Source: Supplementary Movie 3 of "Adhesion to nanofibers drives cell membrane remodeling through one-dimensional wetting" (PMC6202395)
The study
The authors examine how the bacterium Neisseria meningitidis, which stays outside host cells and carries long thin fibers called type IV pili, interacts with the plasma membrane of human endothelial cells.

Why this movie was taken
It follows a few adhering bacteria on one host cell for longer than the study's high-speed recordings. The cell is a living human umbilical vein endothelial cell (HUVEC) on a fibronectin micropattern, with no drug treatment mentioned. It expresses the membrane marker PM-EGFP, shown in inverted contrast (darker means more signal). Bacteria expressing the near-infrared protein iRFP are shown in red. Imaging is by oblique illumination; a single focal plane is shown. The left panel shows the cell; the right appears to be an enlarged view of the area around the bacteria (not stated). A black arrow in the first frame points at bacteria. The printed clock runs from 0 to 60 min, one frame every 10 min. Scale bar 10 µm (left panel; none on the right).

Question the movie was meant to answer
What do the bacteria and the host cell membrane next to them do over an hour of contact?

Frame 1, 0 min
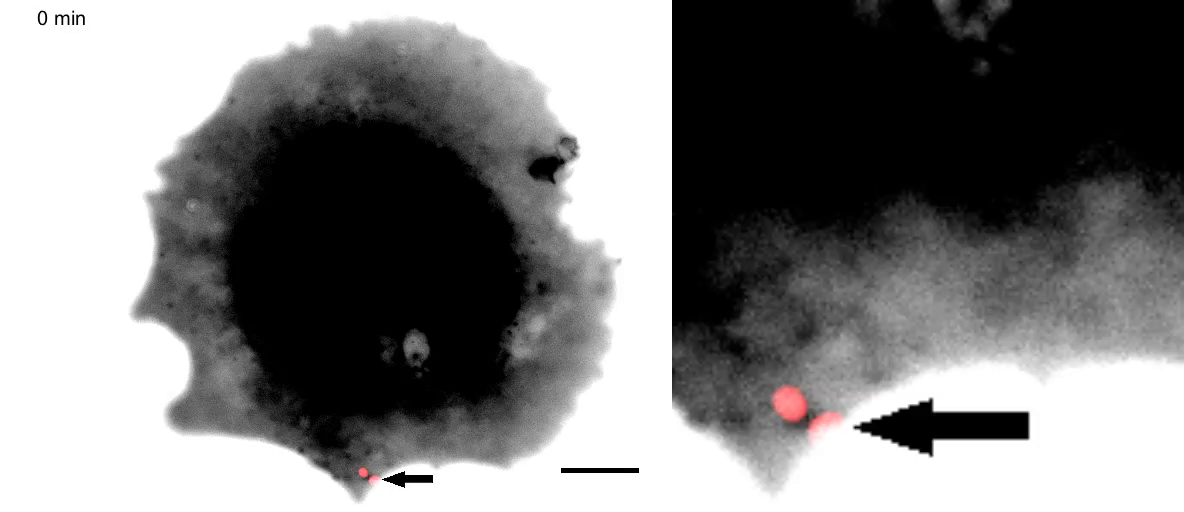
A single endothelial cell is spread on fibronectin, with two meningococci resting on its thin margin. PM-EGFP marks the host plasma membrane, and its signal is heaviest over the thick cell body, where light from stacked membrane and out-of-focus depth probably adds up, and weaker in the flat lamella. The cell edge curves inward between pointed corners, as expected when contractile cortex pulls between adhesion sites.

The two iRFP bodies, each a little over 1 µm across, sit beside one such corner: one over the lamella, the other right at the free edge. They may be single cocci or unresolved diplococci. Their type IV pili are unlabelled, so any contact made by them must be inferred from the membrane. In other work, even a single meningococcus deforms the host membrane, which wets and spreads along the adhesive pili as thin tubular protrusions; blocking actin polymerization does not prevent this, and actin reorganizes only seconds after the membrane has deformed (PMC13458072).

The hour-long recording asks whether a few bacteria can locally reshape this membrane, and whether they stay put, move or multiply. At this point the lamella around them looks largely ordinary. A small patch of stronger PM-EGFP signal between the two bacteria could be early membrane gathering or existing unevenness; later frames must decide.

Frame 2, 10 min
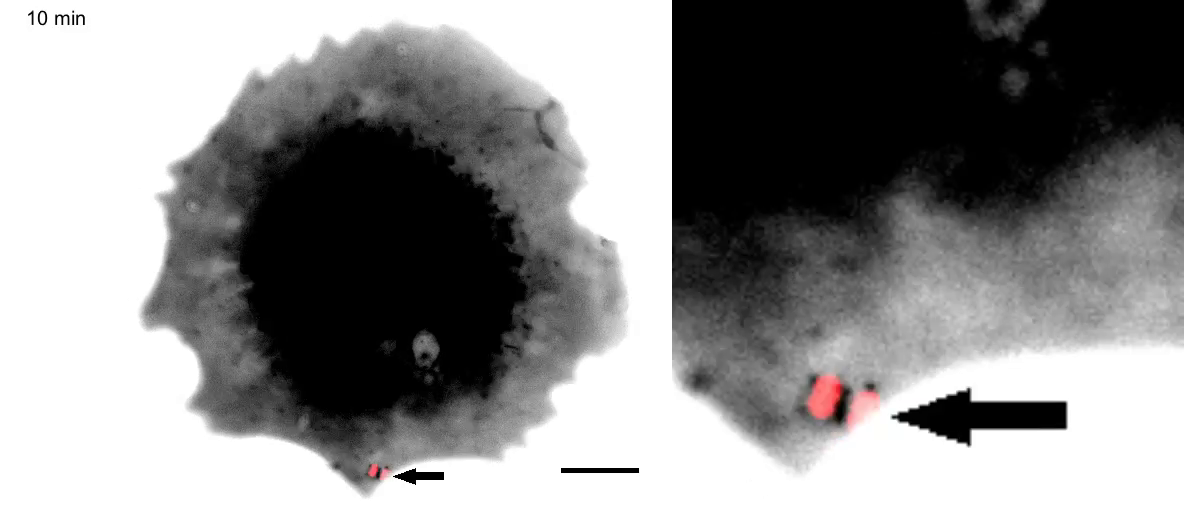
The endothelial membrane is now gathering against the bacteria. The faint PM-EGFP patch between the two meningococci has become a dense band filling the gap, and small dense spots have appeared at their flanks, while the lamella just beyond stays pale. This favours early membrane gathering over pre-existing unevenness. Extra membrane folded or drawn up along the bacterial surface would give this signal, probably as plasma membrane wets and adheres along type IV pili; actin-driven protrusion could also contribute, and neither pili nor actin is visible here. A similar spot at the cell edge away from the bacteria warns that not every focus is bacterial.

Both bacteria stay at the same corner but now look elongated and lie side by side, consistent with growth toward division or diplococci turning. Elsewhere the host margin remodels on its own: a small point on the nearby edge has smoothed out, and the notch on the far side is partly filled.

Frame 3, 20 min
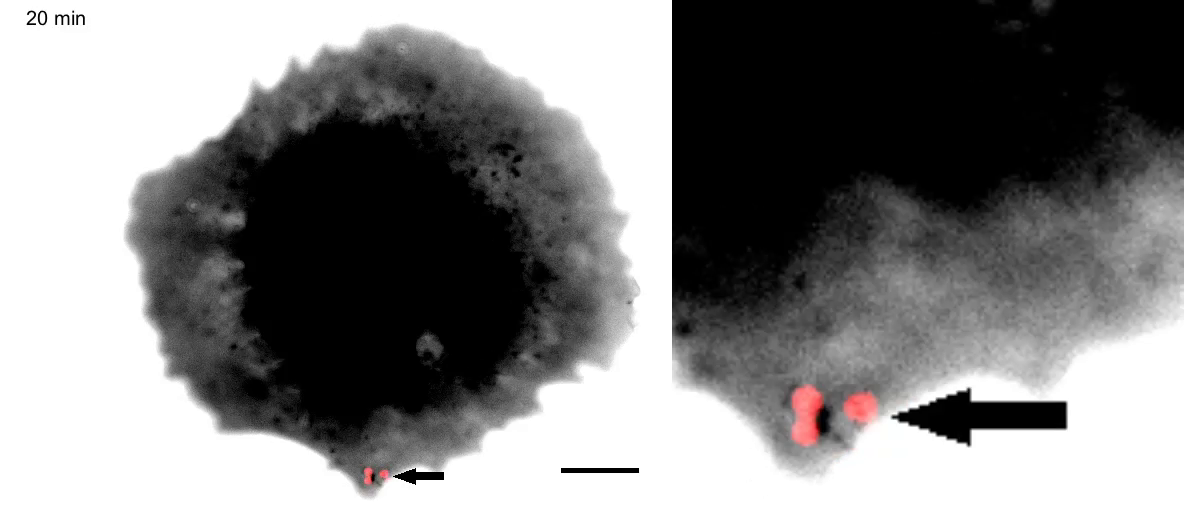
The host membrane stays gathered against the bacteria, but the gathering is dynamic. The dense PM-EGFP band is now a shorter patch hugging one flank of the larger bacterium, and most of the small flank spots have faded. As the bacteria moved slightly apart, the membrane seems to have stayed with one partner instead of spanning the whole gap, consistent with adhesion to its surface or pili. A compact focus still lies just inside the margin away from the bacteria, about 2 µm from the edge spot seen earlier, so this lamella also carries foci that no visible bacterium explains.

The larger bacterium has lengthened from about 1.9 to 2.6 µm and now shows two lobes with a waist, the form of a dividing coccus becoming a diplococcus; reorientation could contribute. Its neighbour looks rounder, perhaps turned end-on.

Meanwhile, the host cell remodels its margin far from the bacteria: concave bays on the far flanks have filled, advancing roughly 5 µm in places, probably by actin-driven protrusion, while part of the margin on the bacteria's side of the cell drew back 2 to 3 µm. One old corner between the filled bays did not advance, so this looks like spontaneous edge remodelling rather than a bacterial response.

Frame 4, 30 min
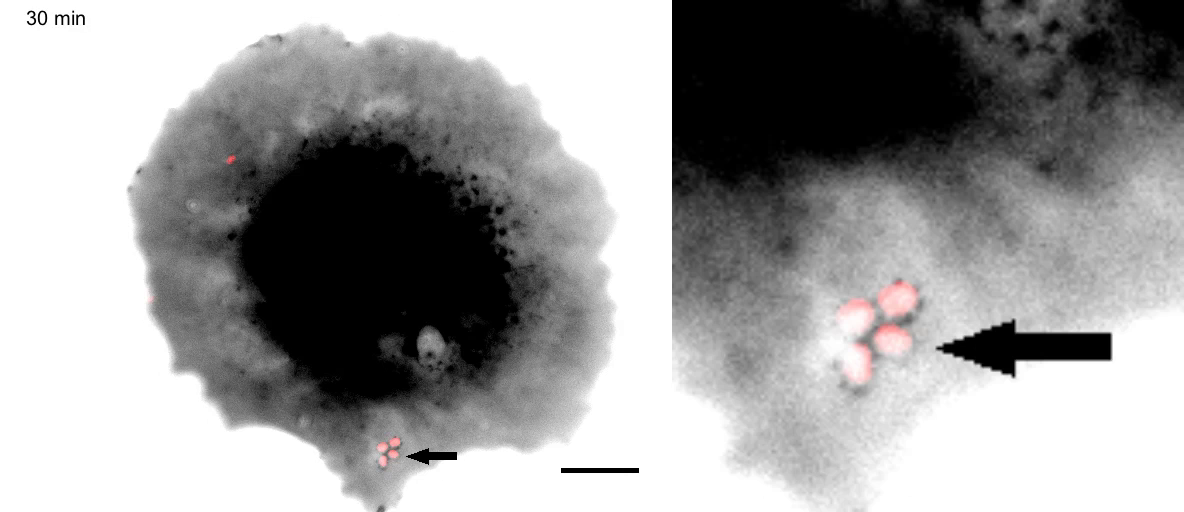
The meningococci now form a compact group of four cocci, and host membrane lines the spaces between them. Each body is only about 1.5 µm long and has no waist, so the constricted 2.6 µm body has most simply completed division, and its rounder neighbour has divided too, a first full doubling. Arrival of another bacterium is possible, since iRFP spots newly appear elsewhere on the cell.

The single dense PM-EGFP patch has given way to thin seams between the cocci and small foci on their outer flanks. The membrane has therefore redistributed as the bacteria rearranged, as expected if it adheres to several bacterial surfaces or their pili. The whole lamella is paler in this frame, perhaps from focus, so total recruitment is hard to compare.

The group has moved roughly 3 µm toward the cell body while the corner extended outward. Pilus-driven crawling or rearward flow of host cortex could carry it; this interval cannot separate them. Elsewhere, the host margin advanced about 5 to 6 µm along two separate stretches, smoothing much of its toothed outline, while another flank drew back 2 to 4 µm, again away from the bacteria.

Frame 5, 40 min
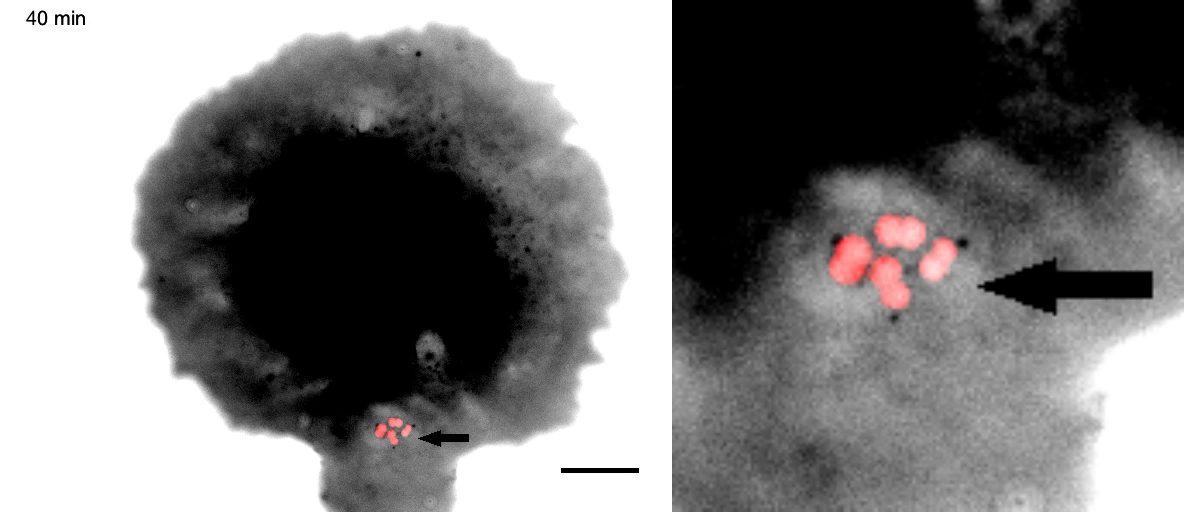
The meningococci are multiplying on the host surface: all four bodies have lengthened from about 1.5 to 2 µm or more, and all now have two lobes with a waist, making four diplococci. Growth and septation in a second division explain this best, although turning or sharper focus could also reveal lobes that were hidden at 30 min. The isolated iRFP spots elsewhere have gone, so those bacteria probably detached or left the focal plane.

As the group loosened, most of the PM-EGFP seams inside it faded. Compact foci now lie at its outer flanks, some just off the bacterial surface. These are probably small membrane protrusions, perhaps drawn along pili and seen end-on; similar dots surround bacteria in the study's companion recordings. A similar focus far from the bacteria still calls for caution.

The host corner has broadened into a lobe nearly 18 µm wide that runs out of view, while the bacteria moved about 2.5 µm toward the cell body. This opposed motion is compatible with rearward cortical flow carrying them, or with pilus-driven crawling; nothing here reports either. Whether the bacteria influenced the lobe cannot be told.

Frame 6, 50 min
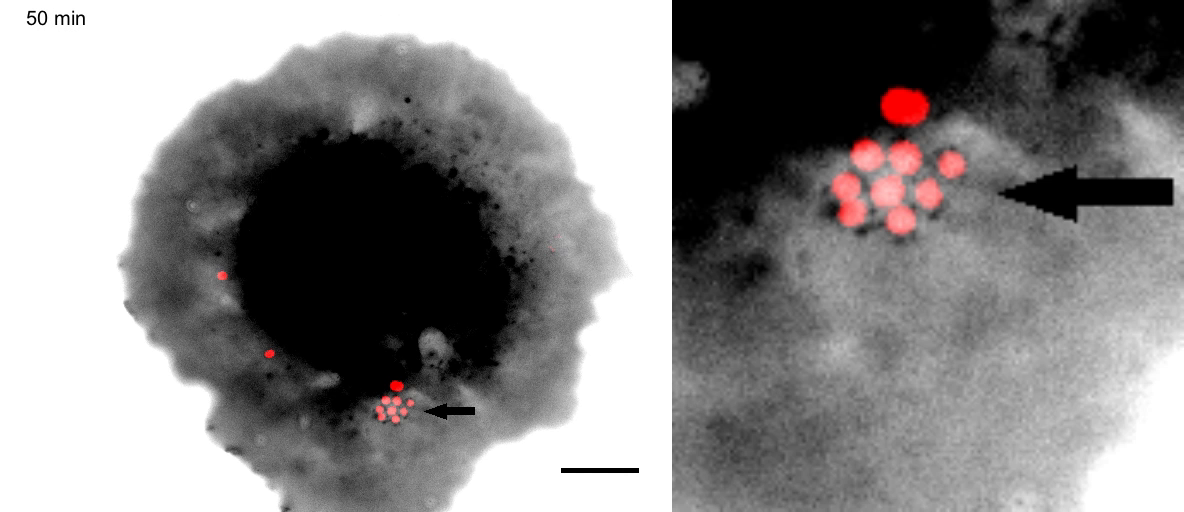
The meningococci have separated into a loose group of eight rounded cocci, each about 1.2 µm across, as expected if the four diplococci seen at 40 min completed septation and their lobes parted. Two bodies have thus become eight in two rounds of division, a pace in keeping with the roughly 20 min doubling reported for meningococcal colonies on endothelium (PMC12711198). The separated cocci may still be linked by pili. A ninth body beside the cell body, about 2 by 1.6 µm and so possibly an unresolved diplococcus, is probably a newcomer from the medium or another focal plane, since the group is missing no member; it looks brighter at least partly because it lies over dense membrane signal. Two isolated spots have also appeared elsewhere.

The host membrane is again concentrated around the bacteria, with PM-EGFP foci and short seams in some gaps and along the outer flanks of most cocci. Each new position seems to gain its own membrane contacts, consistent with adhesion to bacterial surfaces or pili rather than one fixed structure. The thicker cell body nearby may add background.

The group moved nearly another 3 µm toward the cell body while the lobe widened to about 22 µm or more and its shoulders filled, so rearward cortical flow remains plausible.

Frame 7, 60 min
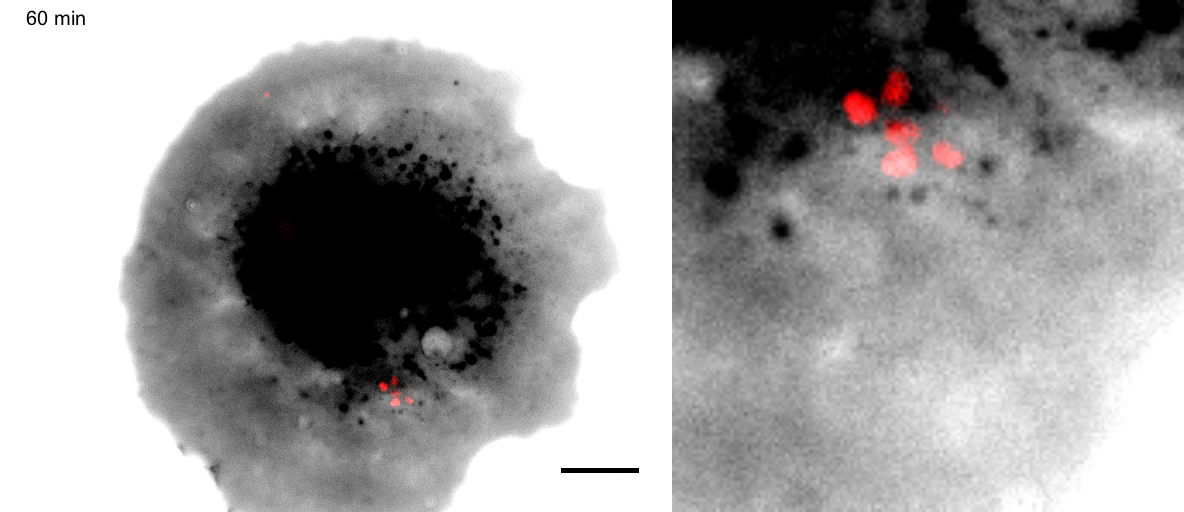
The meningococcal group has broken up. Only about five bodies remain where eight cocci and a neighbour lay, some two-lobed or ragged, and the two over the cell body are dimmer than the body seen there at 50 min. Bacteria probably detached, or moved out of focus as the rest climbed onto the thicker cell body; stacking could also hide some, and death is not shown. The survivors lie roughly 2 µm further inward, but losing outer members alone could shift the group's centre.

The tight PM-EGFP foci and seams have largely gone from the bacterial flanks. A few small foci lie just outside the group, near ground it vacated, perhaps remnants of membrane contacts. Similar dense, rounded bodies now ring the whole cell body, however, so these foci could equally be membrane vesicles brought into focus.

The host cell keeps enlarging the lobe ahead of the bacteria, to nearly 30 µm wide, as the margin on one of its shoulders advances 5 to 7 µm; on the far side of the cell a stretch of margin retracts 4 µm or so into a bay. Over the hour, membrane gathering followed the bacteria but was transient and repeatedly rearranged.

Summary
Type IV pili are thought to draw the endothelial plasma membrane along their length, anchoring meningococci that stay outside the cell. Here, with pili unlabelled, PM-EGFP shows only the membrane's side. At 0 min two bacteria sat on the thin margin beside a weak membrane patch. By 10 min membrane had gathered densely between them; at 20 min it hugged one flank of a body that had lengthened to 2.6 µm and constricted. At 30 min four short cocci were separated by membrane seams, at 40 min they had lengthened into four diplococci with foci on their outer flanks, and at 50 min eight cocci again had foci and seams around them: two rounds of division. At 60 min only about five bodies remained in view, and the close membrane foci had largely gone. From 20 min the group moved inward, about 11 µm by the end, while the nearby host corner broadened into a lobe nearly 30 µm wide. Division and membrane adhesion explain most of this; what carries the bacteria inward is open, and loss of focus may explain some disappearances.

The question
Over an hour, the bacteria stay on the cell, multiply through two divisions, rearrange and travel inward, and then disperse or partly leave view. The adjacent membrane gathers into dense patches, seams and foci that form and dissolve as the bacteria rearrange. The movie answers this partly. Membrane gathering is clearest at 10, 20, 30 and 50 min, and much denser beside the bacteria than in lamella a few micrometres away; multiplication is supported from 10 to 50 min by repeated lengthening, constriction and separation; 60 min shows the loss. It does not show whether membrane follows pili, whether actin is needed, or whether the foci are protrusions. Other work finds that blocking actin polymerization does not prevent such remodelling (PMC13458072). One cell, ten-minute gaps, a single focal plane and no bacteria-free control limit the conclusion.

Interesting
First, the group moved inward at roughly 0.3 µm/min after 20 min while the host edge advanced outward. A pale inclusion in the cell body did not move along that direction, so this is real travel across the cell. It is far slower than meningococci crawling on glass (about 1.6 µm/s, PMC4449605) and also slower than beads carried by fibroblast lamellipodial flow (about 2.8 µm/min, PMC5299216). Slow cortical flow may carry anchored bacteria; restrained pilus-driven crawling is the alternative. Sure of the movement, unsure of the cause. Track actin and surface-bound beads beside wild-type and retraction-deficient (pilT) bacteria.

Second, the corner carrying the bacteria grew into a broad lobe. Bacteria might promote local spreading, but the margin also advanced 5 to 6 µm elsewhere, so confidence is low. Compare edge advance at infected and uninfected corners across many cells on identical micropatterns.

Third, dense rounded PM-EGFP bodies became conspicuous around the cell body from 30 min and especially at 60 min. Over the hour the fully saturated central area shrank from about 41% to 23% of the visible cell, so flattening, refocusing or signal loss may simply have exposed them; endocytic vesicles or a response to light stress are alternatives. Moderately sure they became more visible, unsure that they formed anew. Take z-stacks with endosome markers, uninfected controls and varied light doses.

